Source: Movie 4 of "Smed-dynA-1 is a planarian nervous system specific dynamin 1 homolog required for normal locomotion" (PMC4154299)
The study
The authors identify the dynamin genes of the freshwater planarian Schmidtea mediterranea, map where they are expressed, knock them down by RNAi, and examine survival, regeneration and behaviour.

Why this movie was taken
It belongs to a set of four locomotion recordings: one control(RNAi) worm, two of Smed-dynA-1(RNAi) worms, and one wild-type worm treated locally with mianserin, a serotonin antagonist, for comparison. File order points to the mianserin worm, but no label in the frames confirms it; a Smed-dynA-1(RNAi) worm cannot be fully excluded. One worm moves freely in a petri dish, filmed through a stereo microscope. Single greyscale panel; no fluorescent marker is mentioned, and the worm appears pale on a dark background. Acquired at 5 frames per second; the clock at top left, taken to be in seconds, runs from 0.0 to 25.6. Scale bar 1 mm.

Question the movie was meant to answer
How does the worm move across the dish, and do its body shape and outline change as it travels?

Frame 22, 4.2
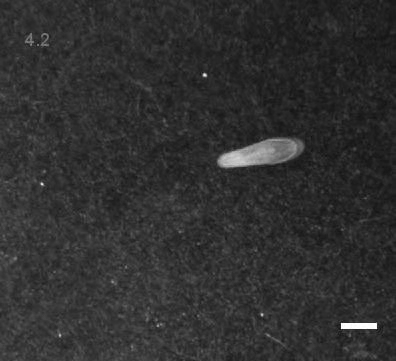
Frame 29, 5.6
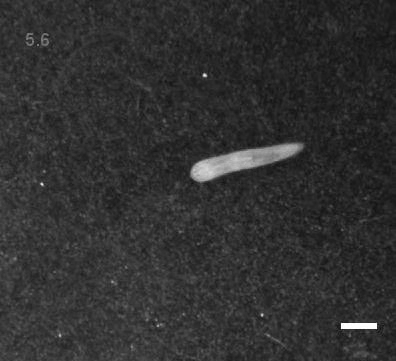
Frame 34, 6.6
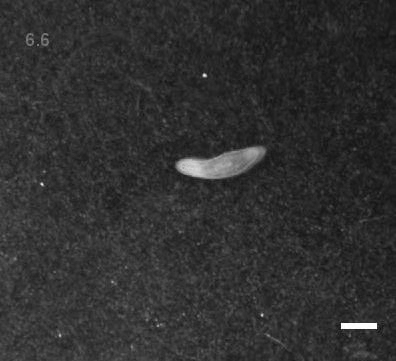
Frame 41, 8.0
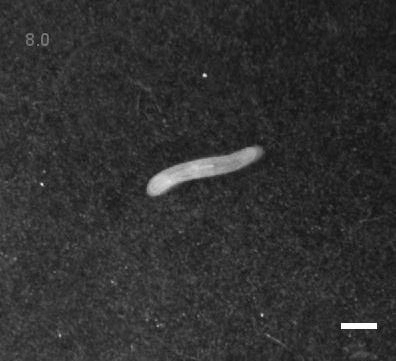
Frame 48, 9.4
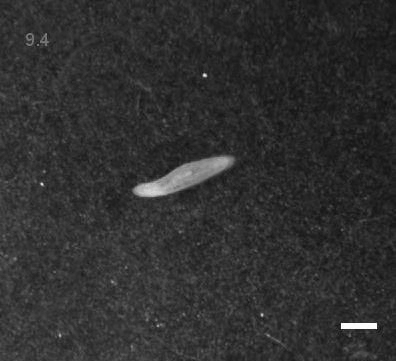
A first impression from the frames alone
Regular strokes are delayed when large head sweeps begin. Seen: pulls begin near clock 3.0, 5.6, 8.2 and 10.8, an even 2.6 s apart. A head sweep at 13.0–14.2 is followed by a pull at 14.2, and longer sweeping at 15.6–19.4 by a weak pull near 17.6. Later pulls start near 20.6 and 23.6. Intervals become about 3.4, 3.4, 3.0 and 3.0 s and do not return to 2.6 s. Inference: steering or exploration may reset or slow the stroke generator, or the stroke may wait for the head to touch down. Drift from fatigue or drug action could give the same trend.

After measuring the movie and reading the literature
Head sweeps and slower inchworm strokes, weakly linked
In one short film an inchworming flatworm takes three steps about 2.6 seconds apart and then four about 3.2 seconds apart, starting when it begins swinging its head, but a second inching worm shows no such link, so the swings cannot be said to cause the delay.

The claim that head sweeps delay the strokes could not be tested properly, and the one available repeat went against it. It would need sweeps evoked at known phases, or many strokes with and without sweeps. Neither exists here.

What is seen is a change of timing in one worm. It moves like an inchworm, stretching with the tail planted and then dragging the rear forward. I tracked the tail tip in every frame. Eight pulls give intervals of 2.54, 2.77 and 2.54 s, then 3.33, 3.37, 3.05 and 3.12 s. Tail noise is about 1 px and strong pulls are 29-52 px, so the step is not tracking noise. The pull near 17.6 s is weak, and the intervals around it depend on how onset is defined; under one definition an interval falls to 2.62 s.

The sweeps are real too: 63 degrees near 13.4 s, later 45 and 40 degrees to opposite sides. The largest, unlisted by the first reader, opens the film and is followed by a long wait. The extra time lies mostly between the shortest posture and the next pull. That would fit a front end swinging when it would otherwise stretch, which is inference.

In this worm, cycles with more head movement are longer (rho 0.71-0.89, p 0.012-0.088, seven intervals, measure chosen afterwards). But within the last four there is no relation (rho -0.2). The last cycle lacks a large sweep and is still 3.12 s, although the head is re-aimed during it. Slow drift is not excluded. The idea that a stroke waits for the head to return fits three of four pulls; the weak one starts at the height of a sweep.

In the other inching worm (s4), intervals run from 2.41 to 3.66 s and have no relation to head movement (rho 0.09, p 0.92). The longest has an almost constant bend. Its sweeps are smaller, so it is a limited test. The control glides; the third film could not be timed.

The paper plots six seconds of perimeter, matching this film's regular strokes from about clock 4. It counts head wiggles for control and RNAi worms, without stroke timing. Published rates for the species cover both rates here. Head scanning is known to interrupt crawling in leeches and fly larvae.

Verdict: a real timing change in one worm; its cause is open, and the kind of coupling proposed is known elsewhere.

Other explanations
1. Slow drift (fatigue, drug uptake or dilution). For: intervals stay near 3.1 s after the large sweeps. Against: a step rather than steady lengthening; order correlates less well with interval than head travel does (0.46-0.68 vs 0.71-0.89). Not separable in 25.6 s. About 0.2.
2. Stroke generator reset or slowed by steering. For: coincidence at 13.4 s, head-travel correlation. Against: s4; no relation within the last four. A reset needs phase-controlled perturbation. About 0.12.
3. Stroke waits for the head to come down. For: pulls at 2.9, 14.1 and 20.5 s begin as the head returns toward the axis (3 of 4 pulls that follow sweeps). Against: the 17.6 s pull begins near -44 deg (1 of 4), though weak and uncertain in onset. Head contact cannot be seen from above. About 0.05.
4. Measurement artefact. Against: criteria agree on the early intervals and on the step at 14 s; tail stable when planted. For: the intervals around the weak pull depend on the criterion; foreshortening when the head is lifted or rolled (16.2-16.8 s); head near the image edge in the last cycle. About 0.03 for the step itself.

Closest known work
Nearest opened: PMC6894859, planarian scrunching and peristalsis. S. mediterranea references 0.40 +/- 0.09 (amputation scrunching) and 0.26 +/- 0.07 cycles/s (peristalsis); this worm's 0.39 then 0.31 lie within that spread. Only consecutive straight-line cycles are analysed, and head lifting or wiggling is suggested to lower maximum elongation (in D. japonica). Left as new: timing of single strokes against head sweeps, and that is unproven here.
PMC3897618 (opened): leech scanning can interrupt and modify crawling (personal observation); in one species head movement follows each crawling step. Same kind of coupling, other animal.
PMC3156121 (opened): fly larvae alternate head sweeps and peristalsis. Same kind; other animal, full pause.
PMC9362985 (opened): review listing inching and head swings separately in passages read.
PMC10409504 (abstract only): larvae change crawl frequency mainly by time between waves.
PMC6155068 (abstract only): planarian wigwag head motion in photo-response.

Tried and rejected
Duplicate frames: none. Four onset criteria compared; the weak pull's timing is unstable. Head-travel measure added after seeing the data: supports the link here, fails in s4 and within the last four intervals. My earlier description of the last cycle as sweep-free was too strong: 111 deg of travel. Strict head-touch-down rule not supported (3 of 4). s3 tracking failed twice, so its stroke timing is unknown. Second worm in s4 too briefly in view. Body length as trigger not relied on because lifted heads foreshorten it.

